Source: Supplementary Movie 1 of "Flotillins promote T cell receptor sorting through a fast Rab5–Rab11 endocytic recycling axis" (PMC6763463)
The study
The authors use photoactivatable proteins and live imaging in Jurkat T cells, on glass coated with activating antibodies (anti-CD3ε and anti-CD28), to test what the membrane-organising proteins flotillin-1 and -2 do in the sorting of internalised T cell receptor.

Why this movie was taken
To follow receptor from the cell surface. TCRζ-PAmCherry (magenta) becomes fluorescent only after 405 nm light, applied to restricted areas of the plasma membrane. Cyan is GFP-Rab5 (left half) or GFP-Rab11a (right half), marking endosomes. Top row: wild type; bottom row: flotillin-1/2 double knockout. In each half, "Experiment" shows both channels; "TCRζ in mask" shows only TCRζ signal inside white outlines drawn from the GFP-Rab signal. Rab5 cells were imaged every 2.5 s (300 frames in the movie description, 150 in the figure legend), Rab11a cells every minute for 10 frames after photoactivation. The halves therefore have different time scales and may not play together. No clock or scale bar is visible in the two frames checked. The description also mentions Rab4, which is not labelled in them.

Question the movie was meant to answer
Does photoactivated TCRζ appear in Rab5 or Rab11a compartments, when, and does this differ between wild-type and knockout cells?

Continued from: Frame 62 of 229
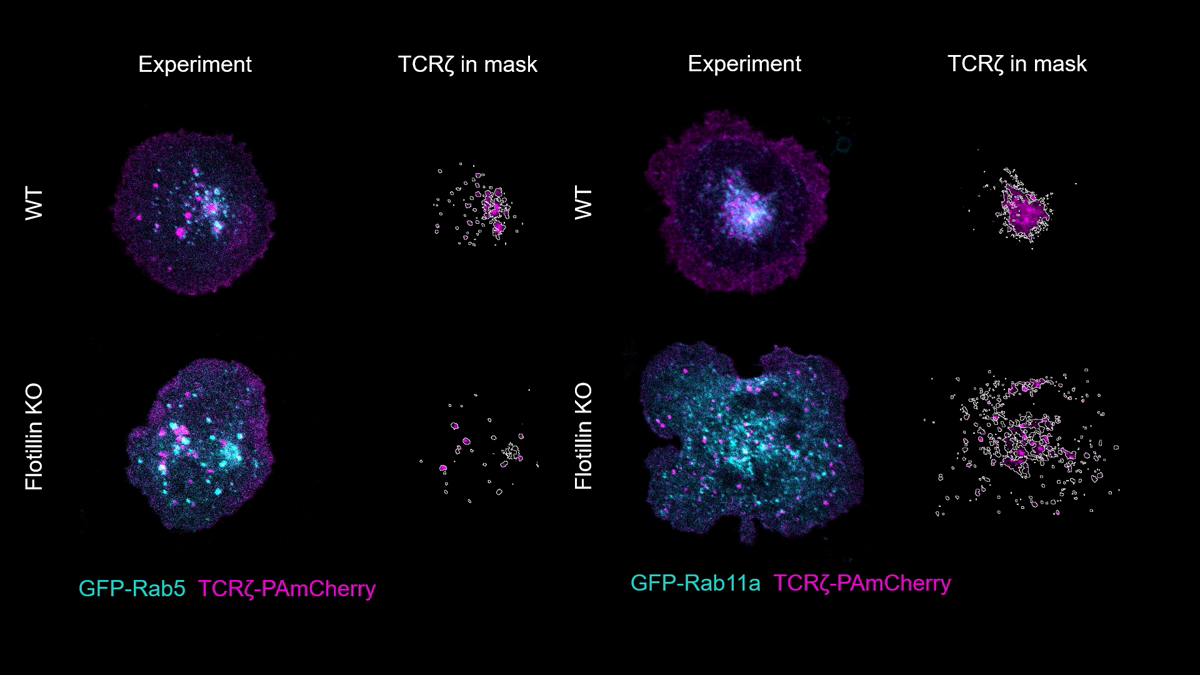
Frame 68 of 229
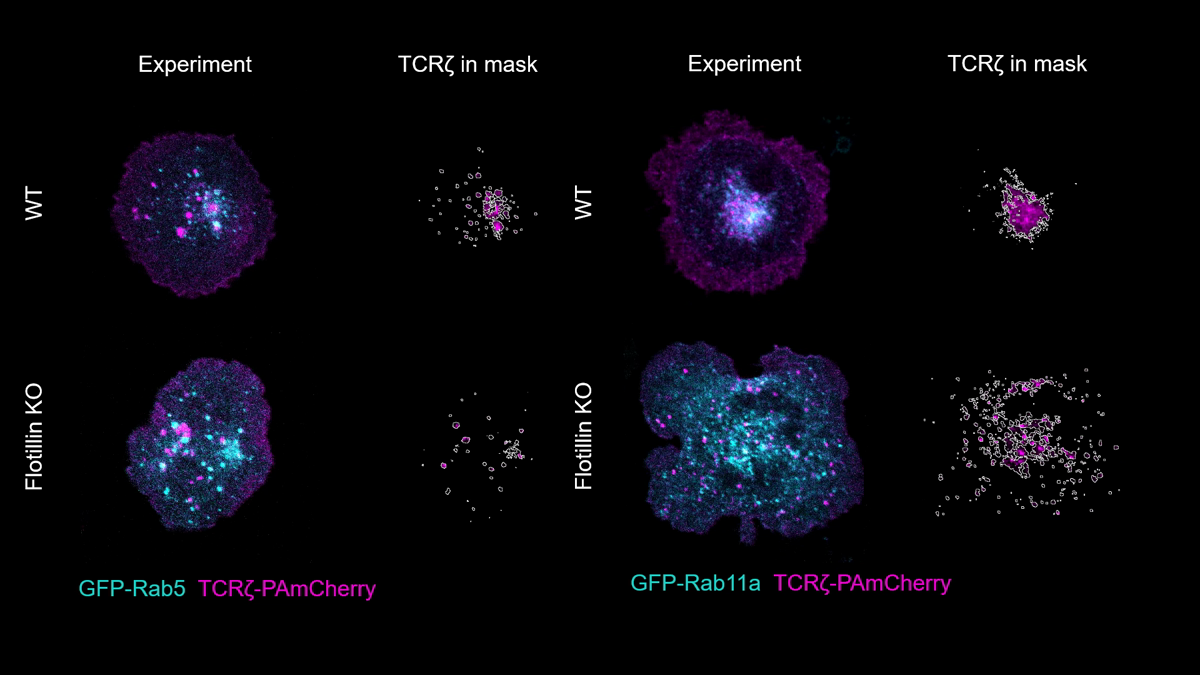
In the knockout Rab5 cell, receptor carriers gather more tightly beside early endosomes. Several TCRζ puncta draw into a compact, partly ring-like group that abuts two Rab5 endosomes, both of which contain some receptor themselves, and another punctum sits at the border of the large Rab5 cluster. Within that cluster a spot at its far edge carries weak receptor, but most of it gains little. Bright carriers and Rab5 endosomes thus remain mostly distinct while in contact, which suggests tethering with limited sharing of contents, or a separate, unmarked compartment. The endosome farther from the lit margin keeps receptor, though its mask is smaller, fitting limited entry and possible partial exchange.

In the wild-type cell, the Rab5 cluster stays loaded, including the compartment at its edge, while larger TCRζ puncta without Rab5 persist alongside, so flotillin-containing cells also keep receptor outside Rab5. The faint puncta toward the opposite margin fade away, which favours vesicles briefly crossing focus over lasting new carriers.

The Rab11a cells do not change, because no new image was acquired.

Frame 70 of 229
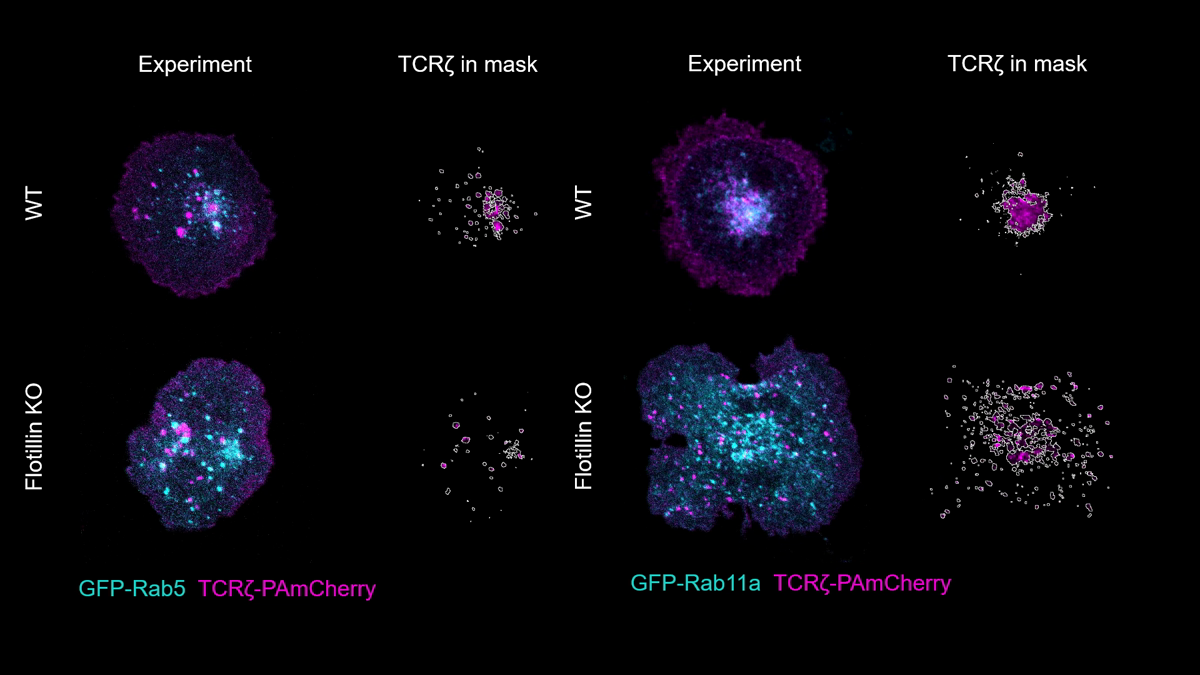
In the knockout Rab11a cell, the recycling network gathers toward the cell centre without drawing most receptor carriers with it. Over this step, nominally a minute, Rab11a becomes denser and more ring-like centrally, while TCRζ puncta become numerous again in the peripheral lobes, especially on the side with the cleft. Some central masks still contain receptor, but many puncta lie beside or between Rab11a structures. The inward shift I described earlier therefore looks temporary, or partly a change in focus, although masked receptor stays above its first level. The lobes flanking the cleft now nearly enclose a gap, so active spreading, probably actin-driven, may also bring carriers into the imaged plane.

Wild-type Rab11a draws in its upper extension and rounds up, still concentrating TCRζ, although several receptor spots remain around its edge. The compartment changes shape without losing its pool.

The Rab5 panels show no new image in this interval.

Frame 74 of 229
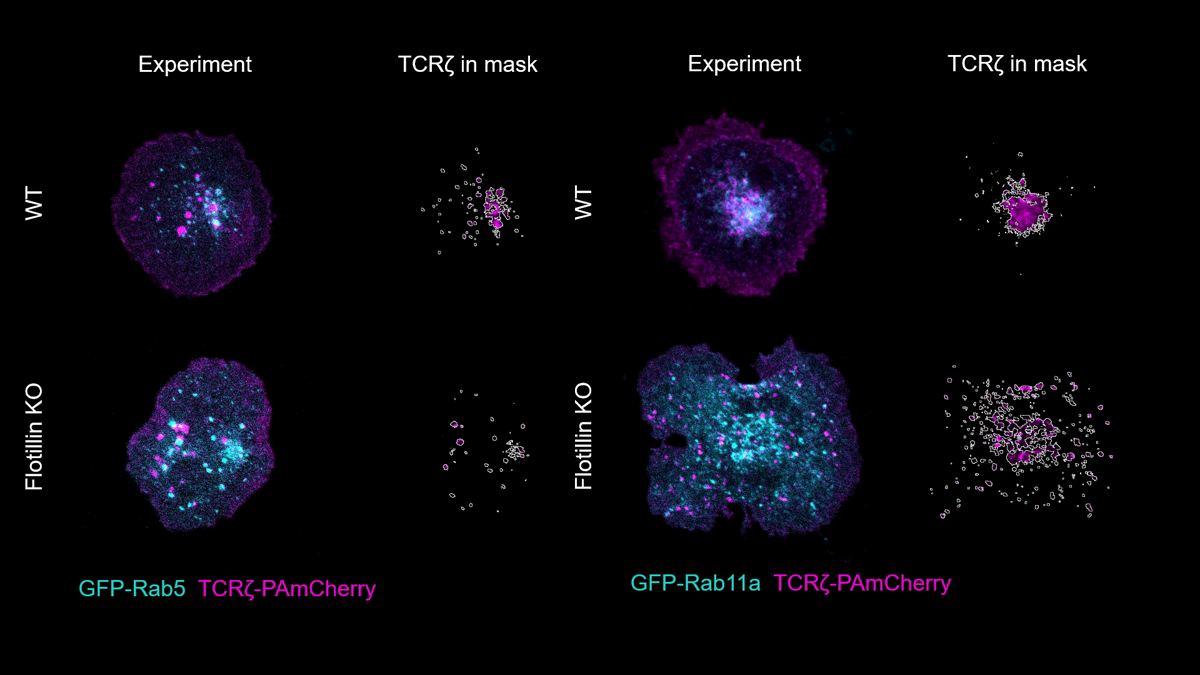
In the flotillin knockout, receptor carriers and Rab5 endosomes stay docked side by side, sharing little of their contents. The compact TCRζ group remains wedged between two bright Rab5 endosomes that themselves hold some receptor, and another receptor punctum stays at the border of the large Rab5 cluster, which remains weakly labelled. Contact that outlasts several images, during which smaller puncta nearby rearrange, favours tethering, or shared positioning on the cytoskeleton, over chance passing. It still does not tell whether fusion is limited or the carriers are a different, unmarked compartment. Toward the lobed margin, receptor puncta shift around the Rab5 endosome that had gained receptor. Three small endosomes still hold TCRζ, so limited entry persists without visible spread to the cluster.

In the wild-type cell, the Rab5 cluster stays loaded and the large Rab5-negative puncta hold their places. The small punctum near the rim dims, probably by leaving the focal plane, though bleaching could contribute.

The Rab11a cells are unchanged, because no new image was acquired.

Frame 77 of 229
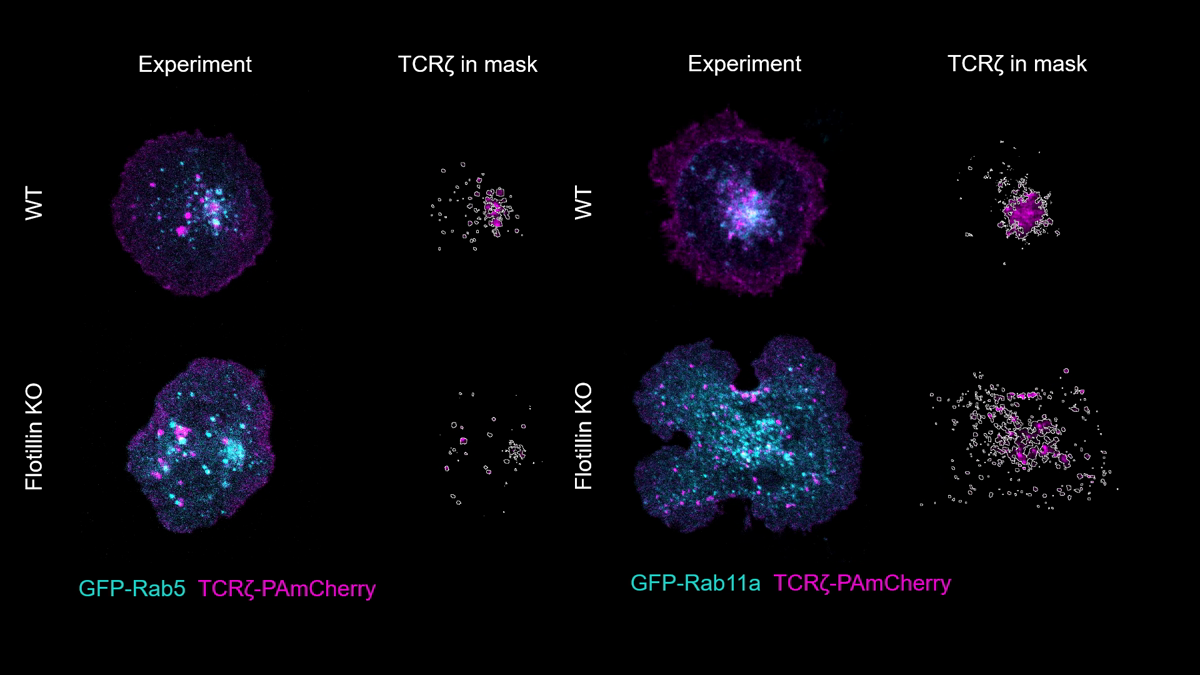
In the knockout Rab11a cell, receptor carriers again shift from the lobes toward the cell body. Over this step, nominally a minute, TCRζ puncta thin out in the lobes, more central Rab11a masks contain receptor, and bright puncta crowd along the base of the deep cleft, where some Rab11a also lies. The lobes round up on either side, so the concave edge, probably under actomyosin tension, may trap vesicles or simply stack membrane in the image plane. Carrier position fluctuates, yet mean receptor signal inside Rab11a masks has now nearly doubled since activation. That favours slow net loading, although total TCRζ in the plane rose too and the masks remain far less enriched than the wild type's.

Wild-type Rab11a sends extensions back out toward the upper margin, some with receptor spots alongside, while its core stays loaded, fitting repeated tubule remodelling.

In the knockout Rab5 cell, the compact TCRζ group remains against Rab5 endosomes, and receptor is still clear in the inner chain compartment and the one toward the lobed margin. Occupancy of these is lasting. The wild-type Rab5 cluster stays loaded.

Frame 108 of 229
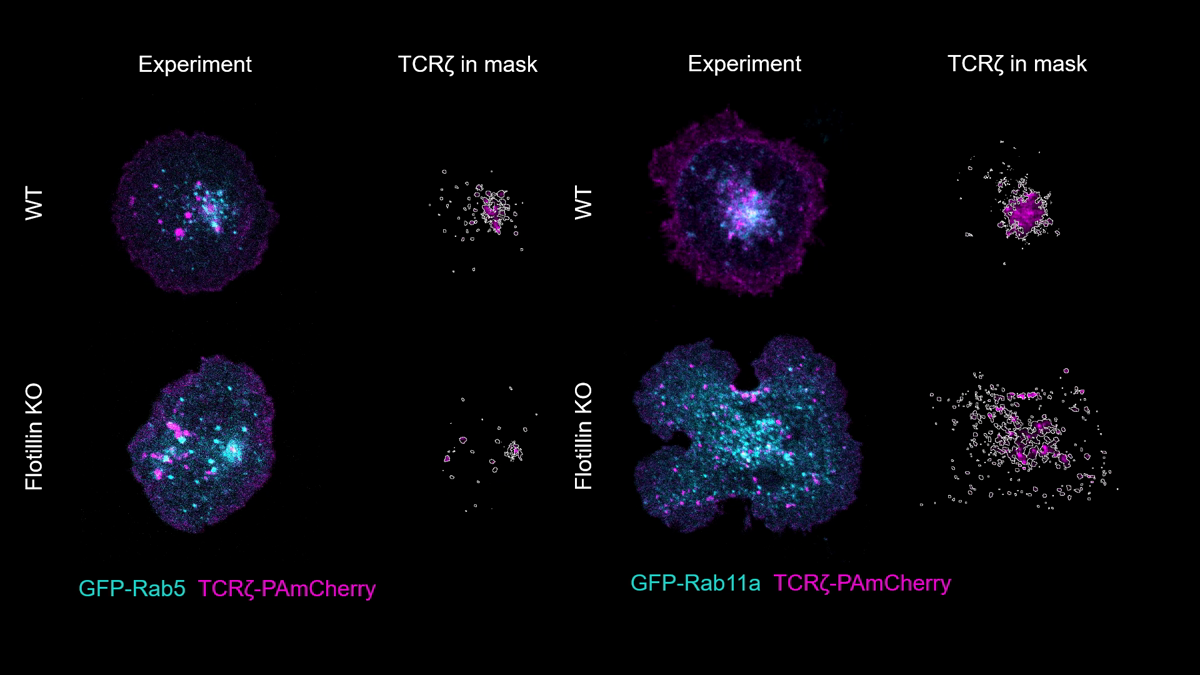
In the flotillin knockout, a receptor carrier moves into contact with the large Rab5 cluster. The TCRζ punctum that had rested at the cluster's border is last distinct there at frame 95; from frame 101 receptor signal lies within the cluster instead, so the earlier separation was not absolute. It may have entered an endosome or merely overlie one. Elsewhere, the compact TCRζ group opens into an irregular chain still abutting Rab5, fitting several tethered carriers rather than one fused compartment. The inner chain endosome and one toward the lobed margin keep receptor throughout, and that side of the cell smooths as the membrane fills its concavity.

The wild-type Rab5 cluster remains loaded, especially along its lower edge, but dims by about a quarter. The originally activated flank falls nearly to the level of the remaining membrane, which also dims, so diffusion has largely evened out the surface pool and bleaching probably contributes. The Rab5-negative puncta persist. One new punctum near the rim stays while another appears and fades, fitting mobile carriers or focus changes.

The Rab11a cells stay frozen after ten images from activation, so their recording has ended; this is not biological arrest.

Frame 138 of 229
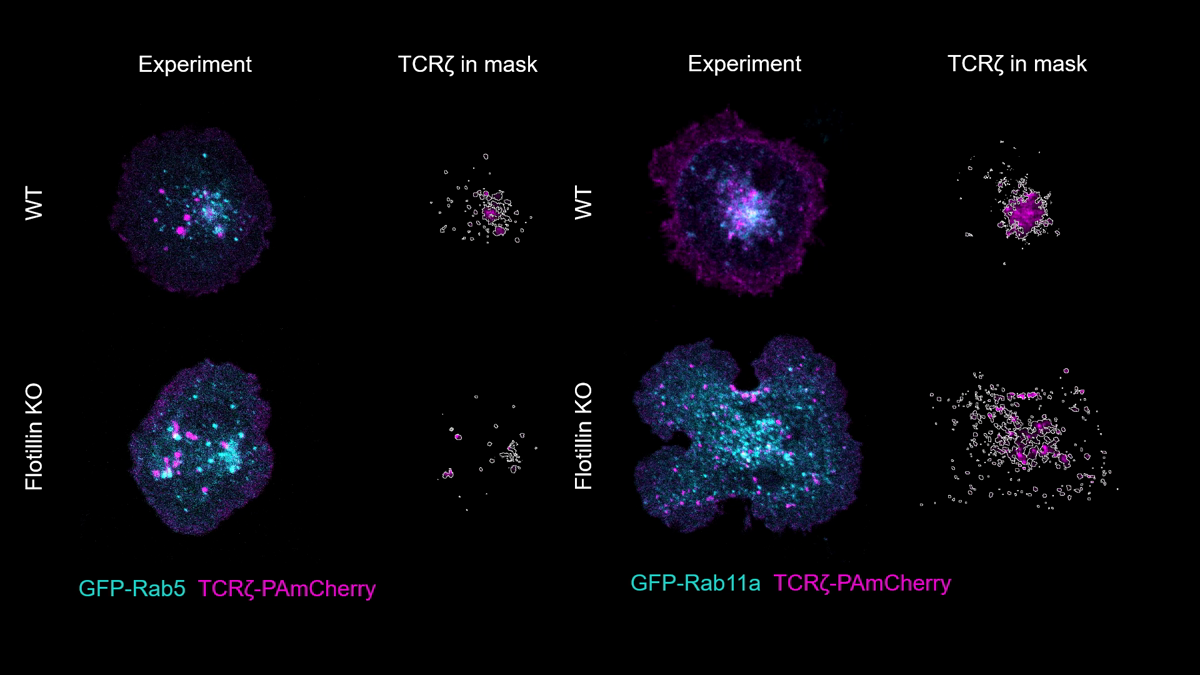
In the flotillin knockout, receptor carriers keep meeting Rab5 endosomes while only a few of these hold receptor. The irregular TCRζ chain first gathers into an arch around a Rab5 endosome, then separates into smaller groups, which supports several mobile carriers held by reversible contacts. The Rab5 endosome under this chain stays receptor-positive throughout, whereas masks toward the formerly lobed margin come and go before a larger one there contains receptor at the end. The receptor signal inside the large Rab5 cluster shifts back outward, and a punctum is again distinct at its border, so the delivery I suggested last time was probably brief contact or overlap. The cluster itself loosens as the nearby cell edge indents.

The wild-type Rab5 cluster disperses a little too, and its receptor shrinks from an elongated patch to a few spots. The rim dims by a similar proportion, so bleaching or a focal shift could explain this as readily as onward sorting. Large Rab5-negative puncta persist, whereas the one nearest the rim disappears.

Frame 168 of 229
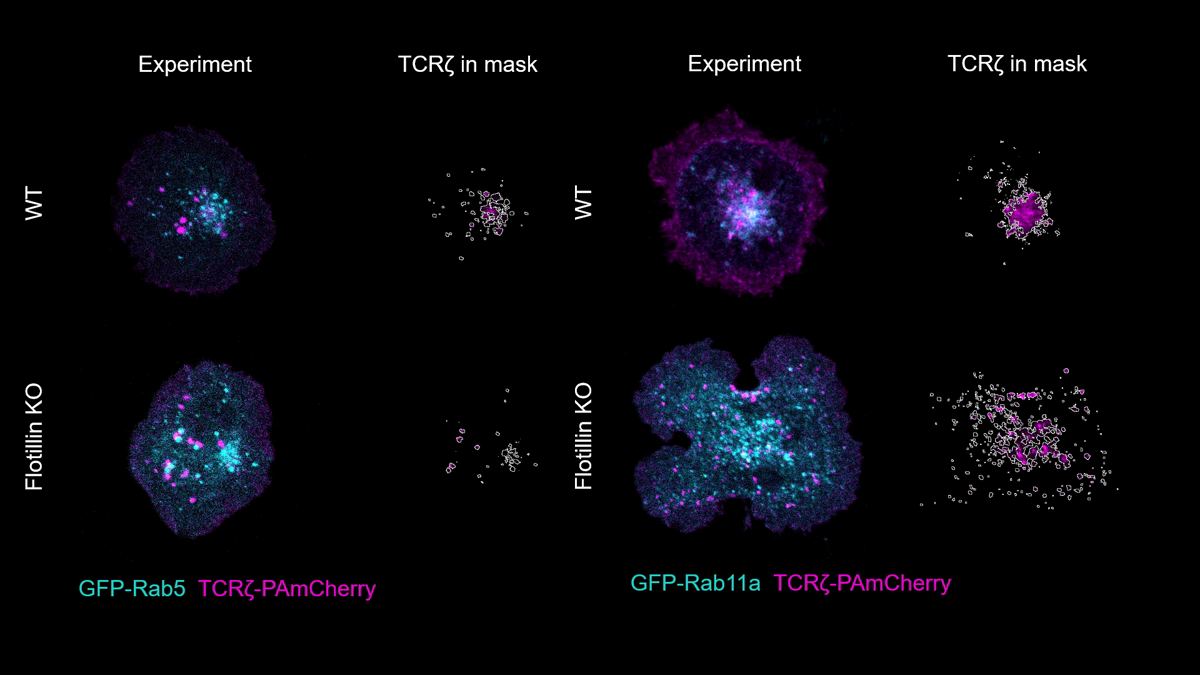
In the flotillin knockout, receptor carriers reshuffle around Rab5 endosomes, while the large Rab5 cluster tightens again and takes up little TCRζ. Carriers near the lit margin string out into a line, then regroup against a Rab5 endosome. Others form a short row toward the cluster, ending in a punctum at its border, and a few move outward toward the cell's upper edge. Line-like arrangements and movement in both directions suggest transport along shared tracks, probably microtubules, so reaching Rab5 endosomes does not appear to be the main limit. Most bright carriers now overlie or touch Rab5, well above what displaced positions would give. Small Rab5 masks near these carriers gain and lose receptor, while the chain endosome keeps it, fitting brief entry or overlap in some and longer residence in others.

In the wild-type cell, receptor within the Rab5 cluster weakens further, leaving faint spots, while the large Rab5-negative puncta stay bright. The cluster, the rim and the whole cell all dim by about 15-20%, so the share of receptor in Rab5 masks is unchanged, and bleaching explains this without onward sorting. The largest puncta sit at the display ceiling, which could hide a comparable loss. A small punctum reappears near the rim.

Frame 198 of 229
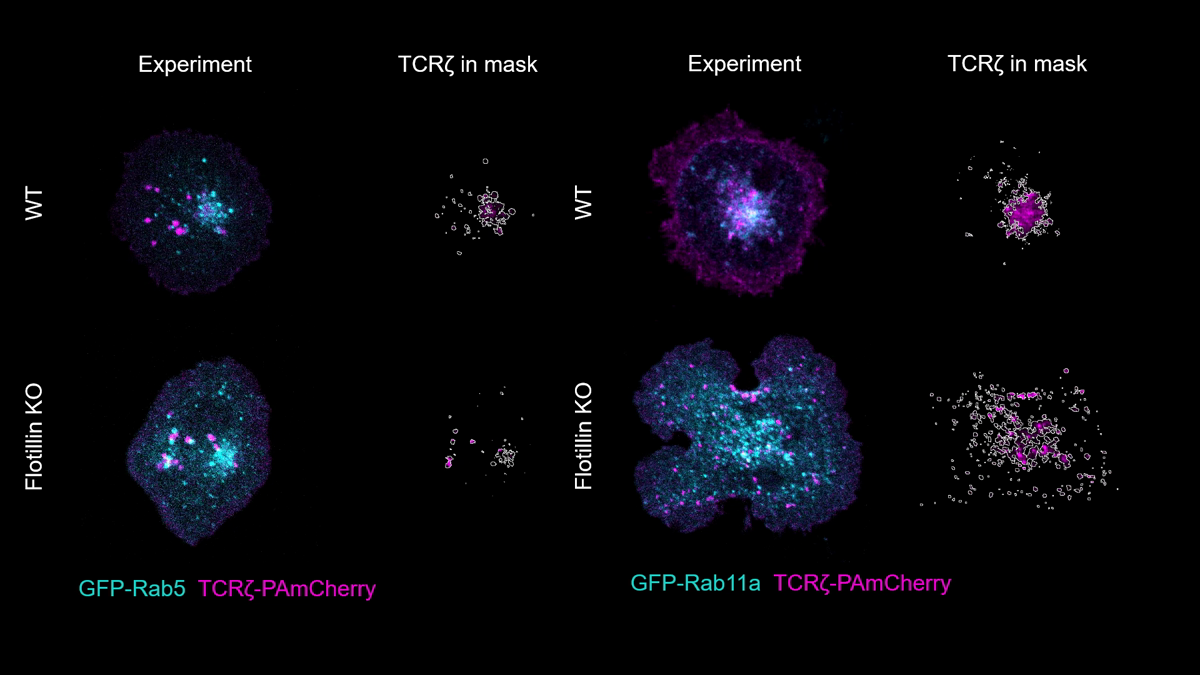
In the flotillin knockout, receptor carriers draw together onto a few Rab5 endosomes, while the large Rab5 cluster takes up little TCRζ. A carrier that had moved toward the upper edge turns back, travels inward over several images and comes to rest against a Rab5 endosome, where it becomes less distinct. Scattered puncta on that side also thin out around a strongly Rab5-positive group, whose mask holds clear receptor. Another carrier near the large cluster briefly overlaps a Rab5 spot, then separates from it again. Docking is therefore followed by some shared signal, but overlap at this resolution cannot prove fusion, and reversible contact remains likely.

In the wild-type cell, the Rab5 cluster keeps only faint receptor, without a further clear drop. Bright Rab5-negative puncta become more spread out, with several now between the large group and the rim. They could be carriers leaving endosomes for the surface, or vesicles entering focus; none is seen budding from Rab5.

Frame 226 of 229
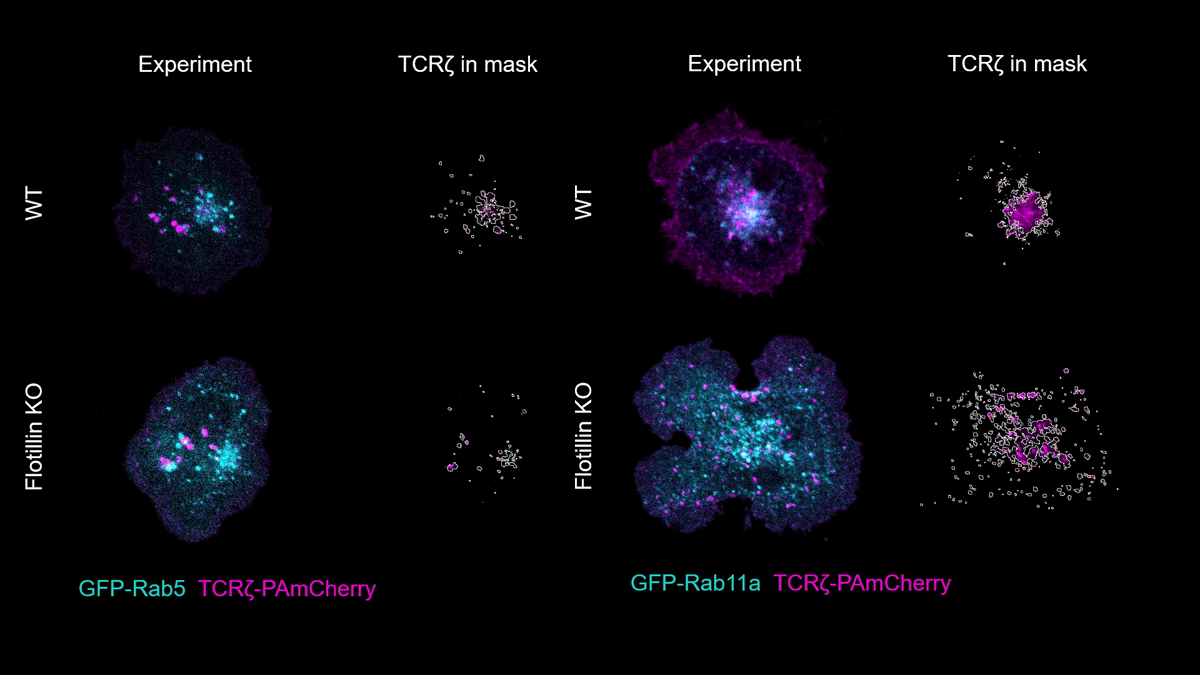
In the flotillin knockout, receptor carriers keep joining and leaving Rab5 endosomes without strongly loading the large cluster. An elongated TCRζ carrier leading toward that cluster resolves into two puncta: one stays at its border while the other moves away. This could be fission or two tethered vesicles parting. Nearby carriers that had strung out again converge on a bright Rab5 endosome and overlap it by the end, yet the masks there gain little receptor; the group nearer the lit margin's opposite side keeps one clearly positive mask. By now about 85% of bright carriers touch or overlie Rab5, against roughly 45% for displaced positions, so contact is frequent while sharing of contents stays limited.

In the wild-type cell, the Rab5 cluster loosens into more distinct endosomes that hold only faint receptor. A weak TCRζ patch at its edge briefly stretches outward, then becomes compact again, perhaps a tubule extending and retracting. Bright Rab5-negative puncta shift among themselves but persist, and nearly all bright puncta now lack Rab5. Rab5 endosomes nevertheless keep the same share of the cell's remaining receptor, so this contrast needs no onward sorting, and no transfer is seen.

